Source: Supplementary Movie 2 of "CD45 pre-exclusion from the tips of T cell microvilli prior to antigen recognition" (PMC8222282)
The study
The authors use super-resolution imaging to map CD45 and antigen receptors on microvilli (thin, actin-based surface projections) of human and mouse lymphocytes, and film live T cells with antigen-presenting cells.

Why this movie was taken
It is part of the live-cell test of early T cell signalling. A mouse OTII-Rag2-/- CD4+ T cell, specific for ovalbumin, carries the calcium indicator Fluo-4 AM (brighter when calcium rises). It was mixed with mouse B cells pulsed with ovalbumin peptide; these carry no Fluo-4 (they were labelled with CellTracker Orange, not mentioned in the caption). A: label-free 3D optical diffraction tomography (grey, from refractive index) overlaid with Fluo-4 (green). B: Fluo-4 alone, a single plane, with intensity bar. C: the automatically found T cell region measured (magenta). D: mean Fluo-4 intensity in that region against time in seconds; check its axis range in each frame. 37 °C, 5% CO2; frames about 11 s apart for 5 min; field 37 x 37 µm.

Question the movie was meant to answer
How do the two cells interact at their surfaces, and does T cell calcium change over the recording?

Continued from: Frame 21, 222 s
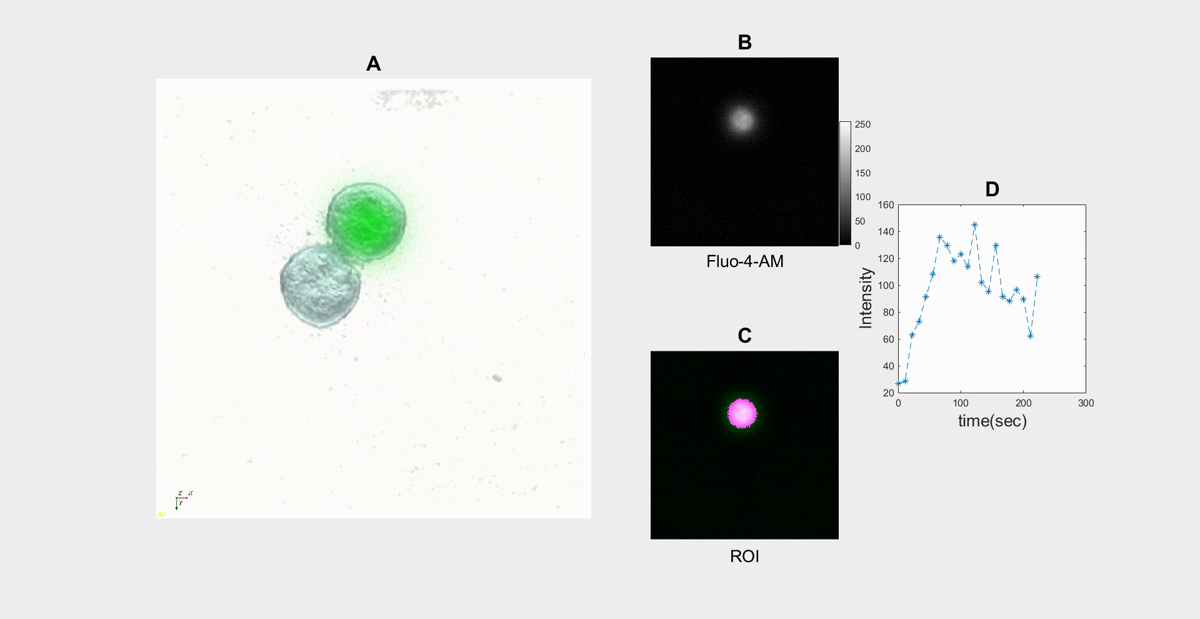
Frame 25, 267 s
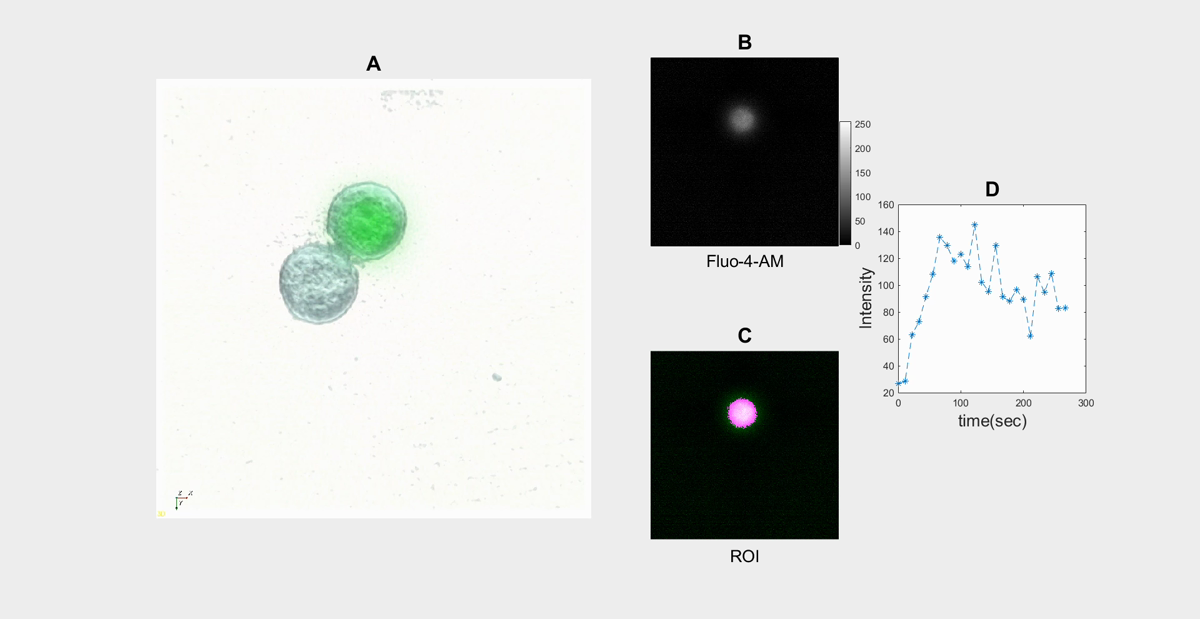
The T cell is keeping its cytosolic calcium raised, so supply still opposes clearance more than four minutes into the recording. Mean Fluo-4 wavers from about 106 to 95 and 109, then falls to 83 at 256 s and holds there at 267 s, still about three times the starting value, with the measured region nearly constant.

The surges look smaller, about 106–109 now against 145 and 129 earlier, but part of that is optical. The Fluo-4 image is now more blurred than in the first two minutes, so more of the cell's light falls outside the measured region; counting that light, the 244 s surge nearly equals the 67 s high. Calcium-dependent inactivation of Orai, stronger PMCA pumping or weaker receptor signalling could still lower the level, but the graph alone overstates the decline. The two matching low values make the latest step down more credible than the isolated dip at 211 s.

The B cell stays nearly round, with only a small bump on its free side, and the junction keeps the closer form reached by 44 s. The T cell has thus maintained its calcium on a stable contact of limited width.

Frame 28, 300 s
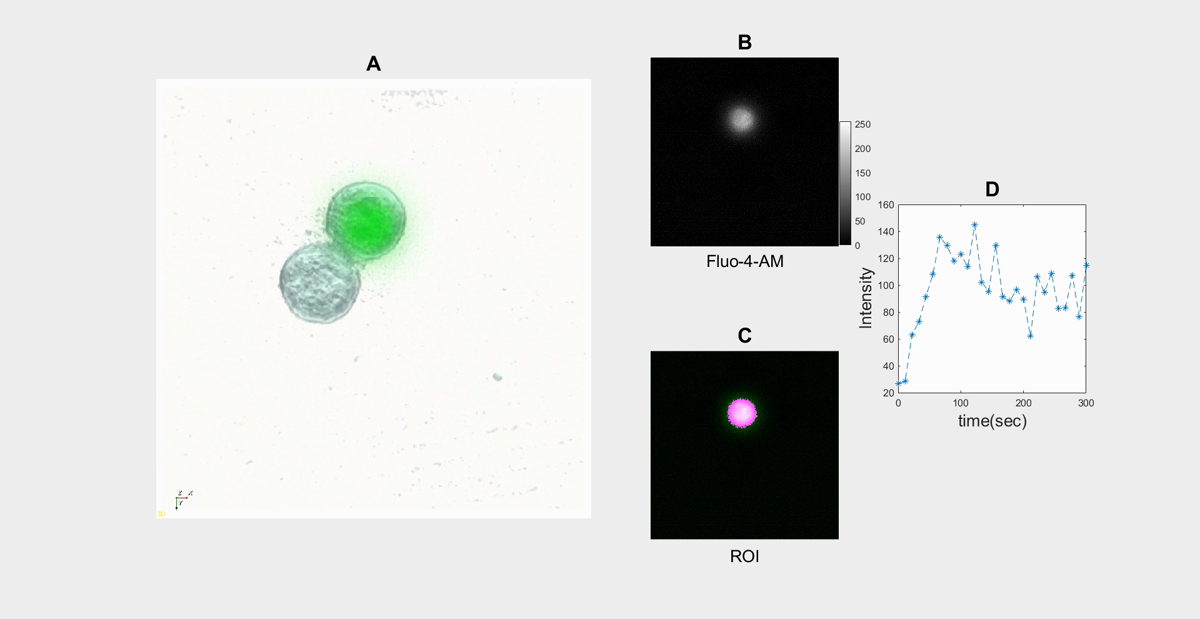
The T cell ends the recording with its cytosolic calcium still raised, so supply continues to oppose clearance after five minutes. Mean Fluo-4 goes from about 83 to 107, 77 and then 115, roughly 4.3 times the starting value, within a nearly constant measured region. The last value exceeds the surges since 222 s, so the step down I described at 267 s does not continue as a steady decline.

Repeated ER release over Orai entry, countered by SERCA and PMCA pumps, could produce such swings. The image is about equally blurred at the high and low points and whole-cell light swings with the mean, so changing focus is not the obvious cause. Frame-to-frame illumination changes remain possible: T cells lying apart in this study's companion recordings can flicker together. The sustained elevation is firmer than any oscillation.

The pair ends attached across a junction about half a cell wide, clearly closer than the near-tangent touch of the first 22 s, while both cells stay round elsewhere. This T cell therefore began its calcium rise on a very small contact and maintained it on a tighter one, without visibly spreading broadly over the B cell. Whether microvilli or CD45 exclusion drove it is not resolved here.

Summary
In T cells, receptor recognition of peptide–MHC activates Lck, ZAP-70 and PLCγ1; IP3 then releases ER calcium, and emptied stores open Orai channels. SERCA and PMCA pumps oppose the rise. The movie shows only the calcium output and the cell shapes, so these steps are inferred.

At 0 s the OTII T cell barely touches a B cell, with fine material, probably cell projections, around the contact. Its Fluo-4 mean is about 27, rises marginally by 11 s, then more than doubles to 63 at 22 s. Between 33 and 44 s the cells close up, and their junction widens from about 2 to about 3.5 µm; it stays near that width. Fluo-4 reaches 91 at 44 s and 136 at 67 s, with a single-point maximum of 145 at 122 s. It then stays raised but uneven, at about 95 at 144 s and 62 at 211 s, and ends near 115 at 300 s, 4.3 times the start. Both cells stay round away from the junction. Part of the later decline is optical, because the Fluo-4 image blurs and light leaves the measured region.

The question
The movie answers the question partly. It clearly shows T cell calcium changing: Fluo-4 rises between 11 and 67 s (frames at 22, 44, 56 s) and remains well above the starting level through 300 s. Neither the measured region nor bleaching explains this rise.

The surface interaction has a visible order: a near-tangent contact with fine material (0–22 s), then calcium rising, then a closer, lasting junction about half a cell wide (compare 22, 44 and 211 s). Individual microvilli, receptors and CD45 are not resolved, and first contact is not captured, so recognition through microvilli is consistent with it but not demonstrated. In the study's no-antigen recording, two T cells with unpulsed B cells start fairly bright and drift downward, without such a rise; in its other antigen recording only one of three measured T cells rises strongly. Antigen is therefore the likely trigger, but these are few cells.

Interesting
First, T cell Fluo-4 swings irregularly after 67 s, with high points at 122, 156 and 222 s and a low at 211 s. Repeated ER release over Orai entry is possible, and conjugated T cells often oscillate (PMC7084896). I am unsure, because most extremes are single points and T cells lying apart in the companion recordings flicker together, so illumination or focus may contribute. A ratiometric indicator, volumetric imaging every second and Orai blockade would test it.

Second, the contact tightens after calcium starts to rise. Calcium-dependent or receptor-driven adhesion and actin remodelling could cause it, but so could a tilt of the pair, and one pair cannot show cause. Side views of many pairs, with and without calcium entry, would help.

Third, the B cell repeatedly extends short protrusions away from the T cell, notably at 122–133 s (nearly 1 µm) and again at about the same place at 178–200 s. Whether these are blebs or actin projections, or linked to the T cell, is unknown. Labelled actin and membrane, with unpaired B cells for comparison, would help.

Both cells also look slightly wider by the end, from about 6.5 to 7 µm. T cells in the no-antigen recording widen about as much, so this is probably drift in imaging or a general effect and not a response to antigen.

